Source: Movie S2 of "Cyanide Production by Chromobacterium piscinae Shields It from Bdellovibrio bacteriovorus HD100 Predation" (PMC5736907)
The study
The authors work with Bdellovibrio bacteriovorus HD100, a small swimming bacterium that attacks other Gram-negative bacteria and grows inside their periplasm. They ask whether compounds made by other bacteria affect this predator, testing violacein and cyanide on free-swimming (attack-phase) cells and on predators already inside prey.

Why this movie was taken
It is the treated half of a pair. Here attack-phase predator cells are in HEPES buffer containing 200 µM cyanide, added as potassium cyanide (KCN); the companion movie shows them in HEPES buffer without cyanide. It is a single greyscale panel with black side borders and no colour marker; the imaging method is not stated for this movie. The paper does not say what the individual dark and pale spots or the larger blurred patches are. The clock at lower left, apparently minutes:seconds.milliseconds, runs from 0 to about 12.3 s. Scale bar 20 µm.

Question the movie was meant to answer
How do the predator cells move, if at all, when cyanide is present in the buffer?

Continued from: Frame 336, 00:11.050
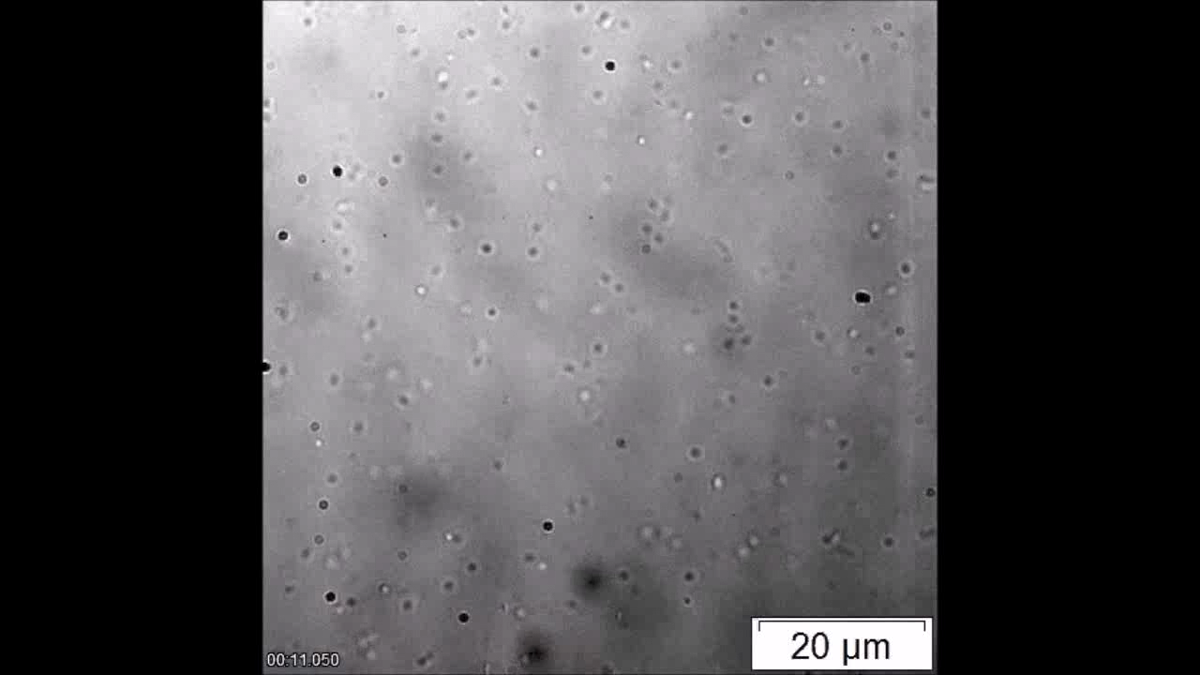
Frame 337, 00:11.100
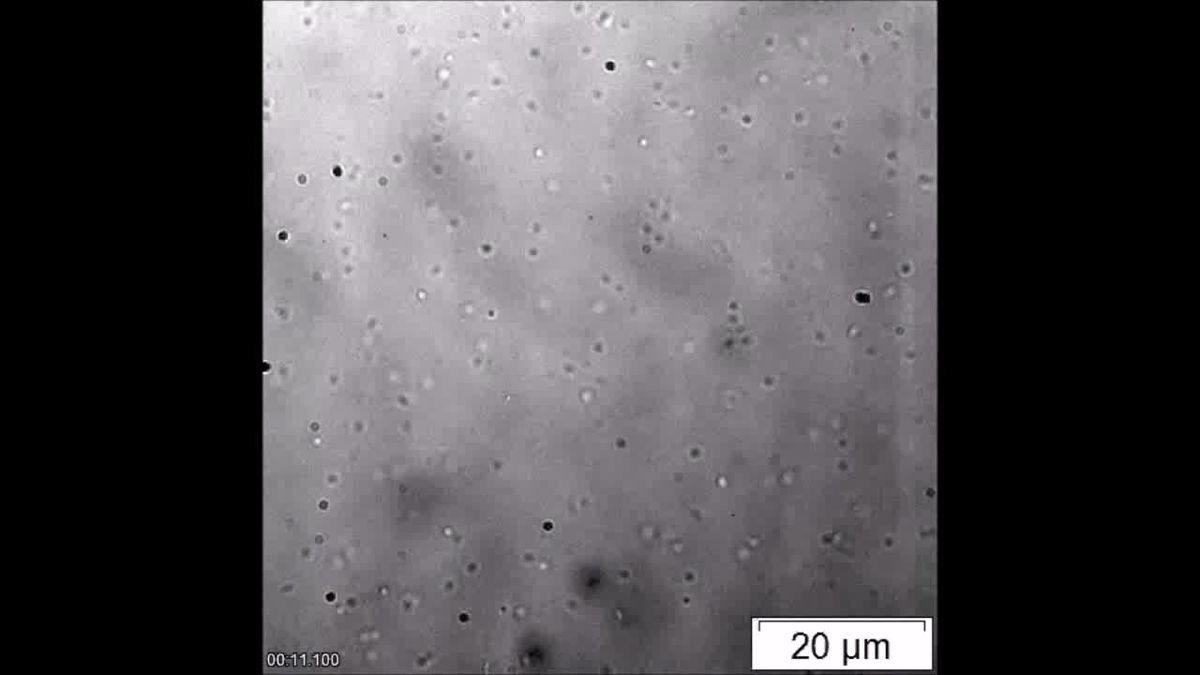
The predators are still jostled and carried rather than visibly swimming. In 0.05 s the pale candidate cells I can follow mostly shift less than about 0.6 µm, and none by more than about 0.9 µm; untreated runners in the companion advance about 0.5-1.5 µm in this time, so the two overlap. Several cells near the centre and lower right share a small rightward component, about what the established flow supplies. Others depart from it: one left of centre moves about 0.5 µm downward, and one at lower left moves about 0.7 µm up and left beside a fixed dark spot. Brownian motion readily supplies that scatter.

Some cells change in appearance more than in position. Right of centre, an elongated body fades to a faint spot almost in place, while a small spot left of centre turns from faintly dark to bright with only about 0.4 µm of movement. Passive tipping or slight defocus could do both, but a compression refresh at this step also redraws spots, so neither need be real turning.

Motors de-energised by cyanide still fit, but weak thrust would be hidden in so short a step.

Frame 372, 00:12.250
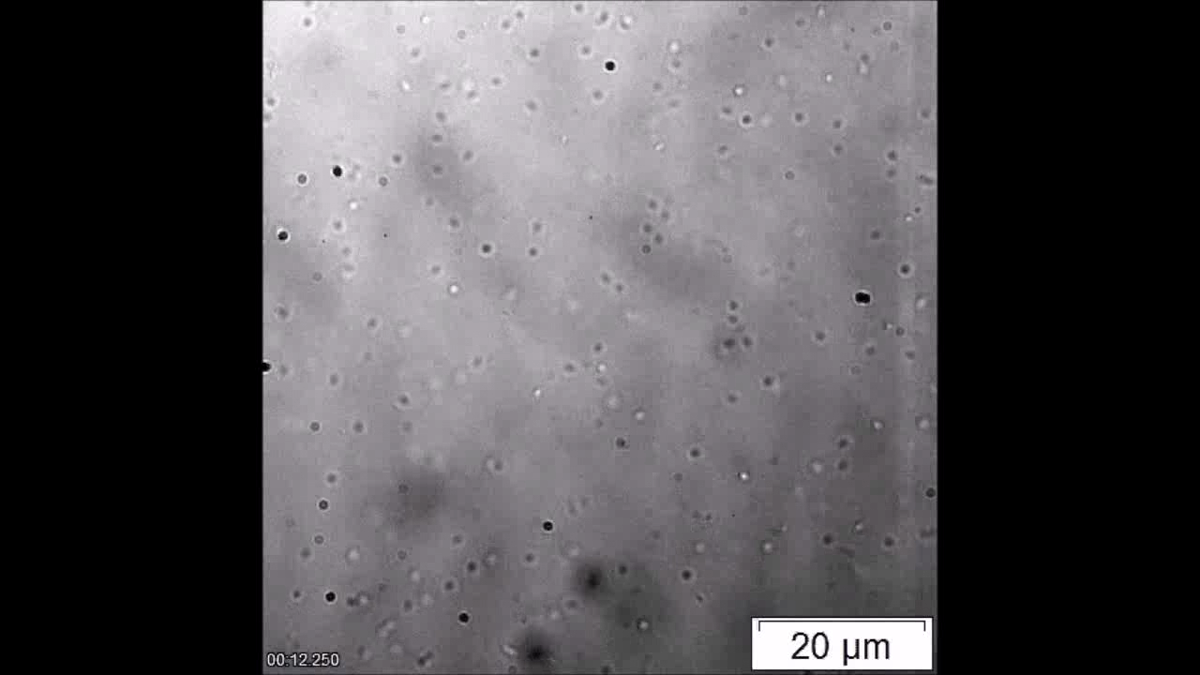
By the end of the recording, most predators are still drifting passively. Over 1.15 s, when an untreated runner could have covered 10-35 µm, pale cells left of centre and near the centre move about 3.5-4 µm. A lower-right cell, brightening as it goes, moves nearly 5 µm almost straight rightward. These 3-4 µm/s paces match the established flow.

One cell near the upper right does the reverse. A dark cell travels about 7 µm leftward in 0.75 s, straight against the flow at nearly 10 µm/s, slipping past several fixed spots, then turns pale and stops. Neither drift nor Brownian motion gives this, so its flagellum probably still drives it.

A slanted rod at lower right gains about 4 µm unevenly: it moves ahead, slips slightly back, then advances beside a fixed dark spot, as Brownian motion on drift would produce. A dark body near the bottom, below a fixed spot, barely moves at first, then tilts and shifts about 1.5 µm rightward, so it is probably free.

Across 12 s, clear runs are confined to a few dark cells, each slow and lasting one or two seconds at most, whereas in the untreated companion many cells run at any moment. Little thrust in most cells fits respiration blocked by cyanide and a fallen proton motive force, but neither that cause, reversibility nor viability is shown.

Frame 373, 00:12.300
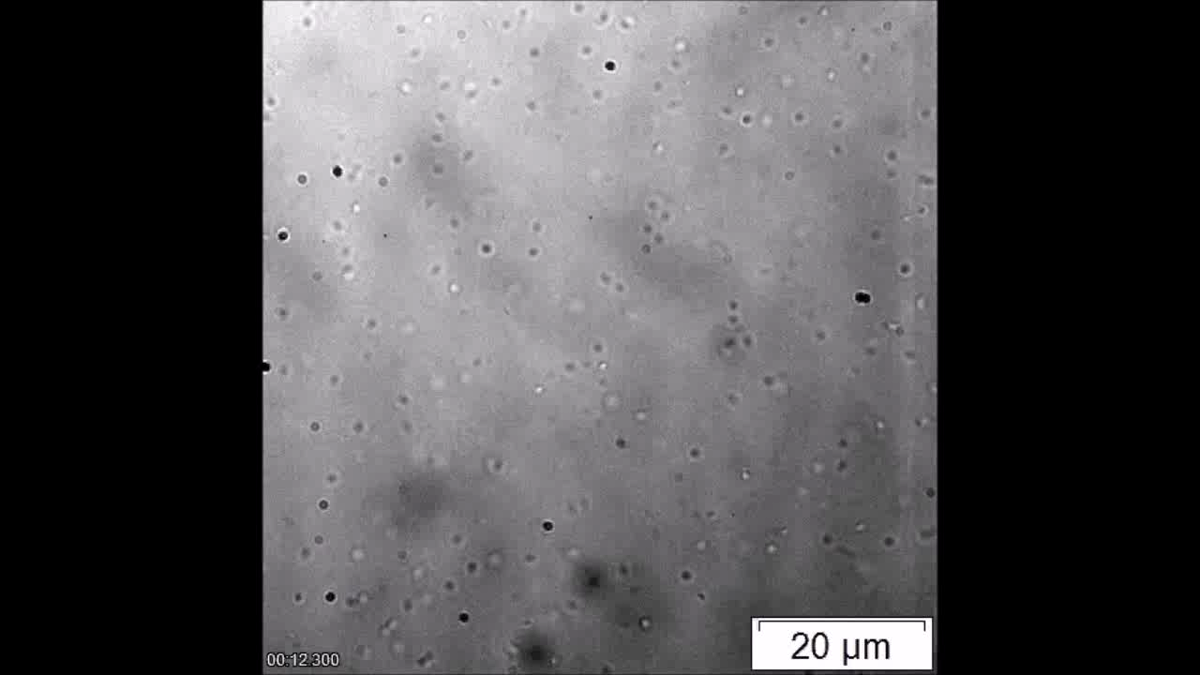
Most predators end the interval as they began it, carried and jostled rather than visibly swimming. In 0.05 s the pale candidate cells I can follow shift at most about 0.8 µm, mostly 0.1-0.6 µm, which overlaps the 0.5-1.5 µm of an untreated runner and so cannot exclude slow swimming. Many, from the left side to the lower right, share a small rightward component while the fixed dark spots stay put. Shared flow with Brownian scatter explains this better than independently steered flagella.

Appearance again seems to change faster than position. At the right edge, a round pale cell becomes a part-dark, part-pale body nearly in place, and one member of a dark pair at lower right fades while the other remains. Passive tipping or depth change could do both, but compression redraws the image at this step and alters even fixed spots. Above them, a pale cell drifts about 0.5 µm toward a stationary dark spot, but contact cannot be judged in projection.

Motors de-energised by cyanide still fit most cells, though so short a step could hide weak thrust.

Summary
Attack-phase *Bdellovibrio* normally hunts by turning a single polar flagellum, probably powered by the proton motive force that respiration maintains. Cyanide blocks sensitive terminal oxidases, so it could stop swimming by cutting off this energy.

Throughout the 12.3 s, nearly all mobile candidate predators behave as suspended passengers. At 0-4 s they drift up and rightward at about 2 µm/s; between about 4 and 6 s the heading turns, and from then on they move almost straight rightward at 2-3 µm/s. A turn shared by all suits liquid flow, not independent steering. Over 0.05 s steps mixed headings show Brownian scatter. Cells alternate between rod-like and compact outlines, probably by passive turning. Against this background four dark cells make smooth runs against the flow at about 10 µm/s: near the left edge (0-1.4 s), near the bottom (0.9-3 s, with a pause), below and left of centre (7.2-8.5 s) and near the upper right (11.1-11.85 s). In the upper left one cell sinks, hovers and then sticks at about 8.3 s. The general lack of runs fits motors de-energised by cyanide, though no frame measures energy state.

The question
In cyanide, the great majority of the predators drift, jostle and turn without swimming; a few still swim slowly and briefly. The clearest evidence for the majority is in the longer intervals (2.75-4.35, 4.35-5.95, 6.30-7.85 and 7.90-9.45 s), where most traceable cells move about 1-8 µm along a shared heading. In the untreated companion many cells follow smooth, curved paths, typically at 10-30 µm/s. Followed over 0.45 s, about 29% of cell paths there exceed 8 µm/s, against about 0.6% here.

The movie answers well how the cells move: motility is strongly reduced, but not abolished in every cell. One treated and one untreated recording, probably at different focus relative to the surface, cannot prove that cyanide is the cause, and neither shows whether the still cells are alive or could recover.

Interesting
1. Four cells run at about 10 µm/s against the drift, far beyond Brownian scatter, which typically adds about 1 µm in 0.4 s. Some motors may retain power through incomplete inhibition, stored energy or a less cyanide-sensitive oxidase, as cytochrome *bd* is in *E. coli* [PMC4815019]. Confidence is high that the runs occur, moderate that flagella drive them, low on the power source. Tracking over time after cyanide addition, with a membrane-potential dye and killed cells, would test this.

2. The fixed spots are of two kinds. The blackest specks and broad blurs lie in the same places in the companion, so they are in the optics. About a hundred other dark spots do not, so they belong to this sample, and are probably cells or debris on the surface. Confidence is high for the optics, moderate for cells. Staining DNA would separate cells from debris.

3. Most free cells pass over fixed spots without staying, probably at another depth, but the upper-left cell turned from pale to dark at about 4.3 s, hovered for some 4 s within a few micrometres and then stayed fixed to the end. Stalled predators may thus settle onto surfaces passively, which could matter for prey capture. Confidence is high that it stopped, moderate that it adhered. Three-dimensional tracking with added prey, then cyanide washout, would test attachment and recovery.

